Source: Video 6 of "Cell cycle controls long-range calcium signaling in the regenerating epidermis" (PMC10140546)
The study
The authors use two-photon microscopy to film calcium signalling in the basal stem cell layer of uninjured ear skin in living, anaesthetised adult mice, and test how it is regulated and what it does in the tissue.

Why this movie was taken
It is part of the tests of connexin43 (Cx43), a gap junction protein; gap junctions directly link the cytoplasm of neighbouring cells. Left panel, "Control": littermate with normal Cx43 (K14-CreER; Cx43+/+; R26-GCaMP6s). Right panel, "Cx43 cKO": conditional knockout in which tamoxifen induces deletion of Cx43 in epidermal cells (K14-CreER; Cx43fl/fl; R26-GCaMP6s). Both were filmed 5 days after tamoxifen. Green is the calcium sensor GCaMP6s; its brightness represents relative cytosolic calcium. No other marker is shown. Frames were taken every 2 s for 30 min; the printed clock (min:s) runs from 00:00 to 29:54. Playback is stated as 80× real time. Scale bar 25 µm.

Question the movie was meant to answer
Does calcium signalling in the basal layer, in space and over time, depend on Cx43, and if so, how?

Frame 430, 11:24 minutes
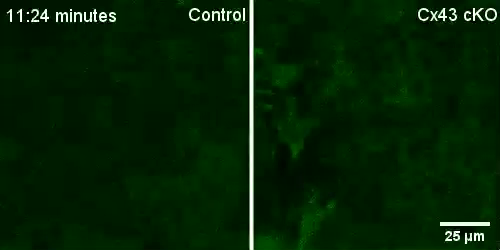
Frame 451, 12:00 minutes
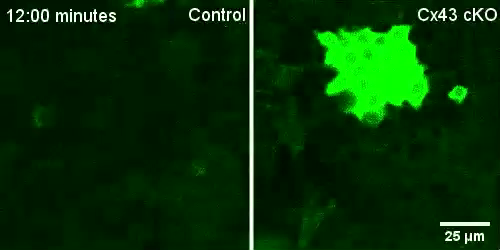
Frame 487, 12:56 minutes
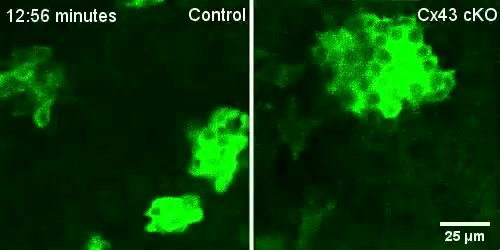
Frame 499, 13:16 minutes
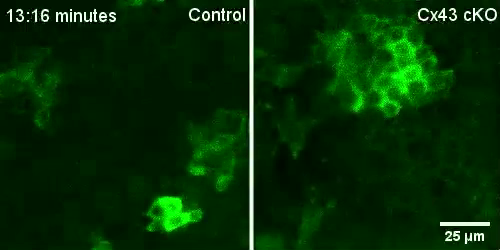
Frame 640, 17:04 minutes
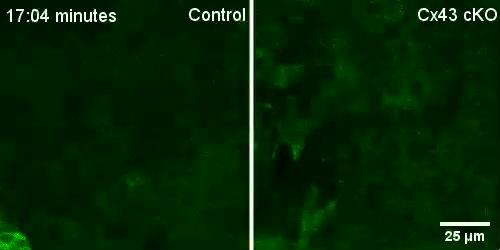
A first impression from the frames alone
Three control groups at similar distances from an earlier group fire within a few seconds of each other. Seen: the left group recruits from about 12:18, then three groups separated by quiet cells become active between about 12:50 and 12:56. My rough contact-sheet estimates put their centres about 85, 95 and 100 µm from the left group. A signal leaving that group would have travelled at about 2.5-3 µm/s, similar to the local fronts. Before this, the control field had been nearly silent, and top-edge cells had become active around 11:56. Inference: this could be a subthreshold or extracellular signal crossing quiet tissue and igniting only receptive sites, a common out-of-plane input, or chance. It bears directly on whether normal Cx43 links distant groups.

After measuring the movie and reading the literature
Separate skin-cell groups flash together, cause unresolved
Once in this 30-minute film, three separate groups of skin stem cells light up with calcium within about 3-6 seconds of each other, but the group nearest the supposed source fires last and coincidence cannot be ruled out, so there is no good evidence that a signal crossed the quiet cells between them.

What could not be tested comes first: there is one Cx43-normal field, no other imaging plane, no sensor for a carrier, and compression that freezes dim tissue. Cause and Cx43 dependence are therefore untested.

What is seen: a patch of basal cells at the left fills with calcium between about 12:19 and 12:31. At 12:50 the other sites are dark. By 12:54 a right-hand group is almost fully lit and a lower group partly; by 12:56 the lower group is full and a small bottom-edge group has appeared. Clock and fading show no missing film. Distances of 85-99 µm are as the first reader said, though three of the four groups are cut by the field edge.

The proposed relay is not supported. The nearest group fires last, at every threshold tried. Pairs consistent with 2-4 µm/s travel are no more common than in shifted data (16 against 21). Local fronts vary from 0.2 to 6.5 µm/s, so a match to 2.5-3 µm/s means little. Only 1 of 9 right, 1 of 8 lower and 1 of 4 bottom events follow the left group by 20-60 s, all in this episode. The lower group re-fires alone with nearly the same outline. These look like local units that act mostly on their own.

Is the coincidence surprising? The evidence is mixed. In one 3.2 s step, all events give 6 distant pairs against 3.8 expected (p=0.18) and one triple against 0.12 (p=0.11). But a 6.4 s window gives pairs p=0.044, and large events alone give a triple at p=0.015-0.036. Those cuts came after the event was seen and do not survive correction for the tests made. Nor is the test strong: three planted links are found 30% of the time.

Other movies do not settle it. Control panels of Videos 3-5 exceed site-shifted data, yet half-minute jitter reproduces this, so it is slow bursts of activity. Video 1 has a small excess of pairs but no excess of triples.

The cKO panel expects fewer than one such pair, so its zero says nothing about Cx43.

The source paper claims Cx43-dependent long-range coordination from whole-field trajectories; in the passages read it neither reports this event nor tests lag against distance. My reading: chance among local groups about 55%, a shared fast input about 28%, a relay from the left about 7%. Uncompressed large fields of both genotypes, with onset jitter fixed in advance, would decide.

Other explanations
1) Shared input to the three later groups (out-of-field or out-of-plane event, nerve, mechanical or other cue), about 28%. For: right and lower start in the same step and bottom one step later, about 40 µm apart each; the large-event triple is rarer than jitter predicts (p 0.015-0.036, post hoc). Against: one episode; no excess of triples in V1, V3, V4 or V5 control fields under jitter; the paper reports no signalling in the spinous layer (Fig. 1D), which weakens a suprabasal source. A sweep from the right at 10 µm/s or more is not resolved at 3.2 s steps.
2) A signal leaving the left group at about 2.5-3 µm/s through gap junctions or extracellular ATP, about 7%. For: rough match to one left-group step. Against: nearest group last, no 2-4 µm/s enrichment (p=0.86), single instance; the left group fires in bulk only once, so the test is n=1.
3) Slow rise of activity across the field, about 7% as a separate cause. For: it explains the V3-V5 pair excess. Against: in V6 control the site-shift test is not significant once refresh frames are removed (p=0.10-0.23).
4) Splice, refresh or display artefact, about 3%. Against: continuous clock and decay; frame 485 is not a refresh frame (481, 511).

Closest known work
Nearest opened: PMC10140546, same data; claims Cx43-dependent tissue-wide coordination of clusters from global trajectories. Left as new: only the description of one near-synchronous triple of separated groups and the onset statistics, not a mechanism.
PMC10938063 (opened): correction; adds citation of Ho et al. 2021, nothing on this event.
PMC10267592 (tried, not in the open collection): commentary on the paper.
PMC5317010 (search opening only): local spikes and long waves in Drosophila discs; same kinds of pattern, different tissue.
PMC8601605 (opening only): model of spikes, transients, waves and global fluttering with two gap-junction-connected populations; not skin.
PMC3574084, PMC3594229 (openings only): ATP release from cultured keratinocytes and ATP-induced Ca2+ signalling in HaCaT cells; make an extracellular route plausible, no test of it here.

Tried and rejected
Constant-speed relay (2-4 µm/s): no enrichment. Splice: rejected by smooth decay. Refresh every 30 frames: events on those frames removed in the final tests. V3-V5 pair excess under site shift: rejected as seconds-scale synchrony because jitter reproduces it. cKO zero pairs as Cx43 dependence: rejected, too few expected. Cross-panel control between two animals: 8 vs 6.9, p=0.40. V1 jitter: small pair excess, no triple excess; with hundreds of events and repeated tests, not taken as support for separated groups. Dim carrier in quiet pixels: inconclusive, compression freezes them. Plane fit to busy periods of other controls: V3 R2 0.23, p=0.002; V4 and V5 not significant; contiguous busy periods, so a different phenomenon. Threshold dependence of firing order: none from 10 to 80. Not possible here: ATP sensor, suprabasal plane, more Cx43-normal and cKO fields, uncompressed data.

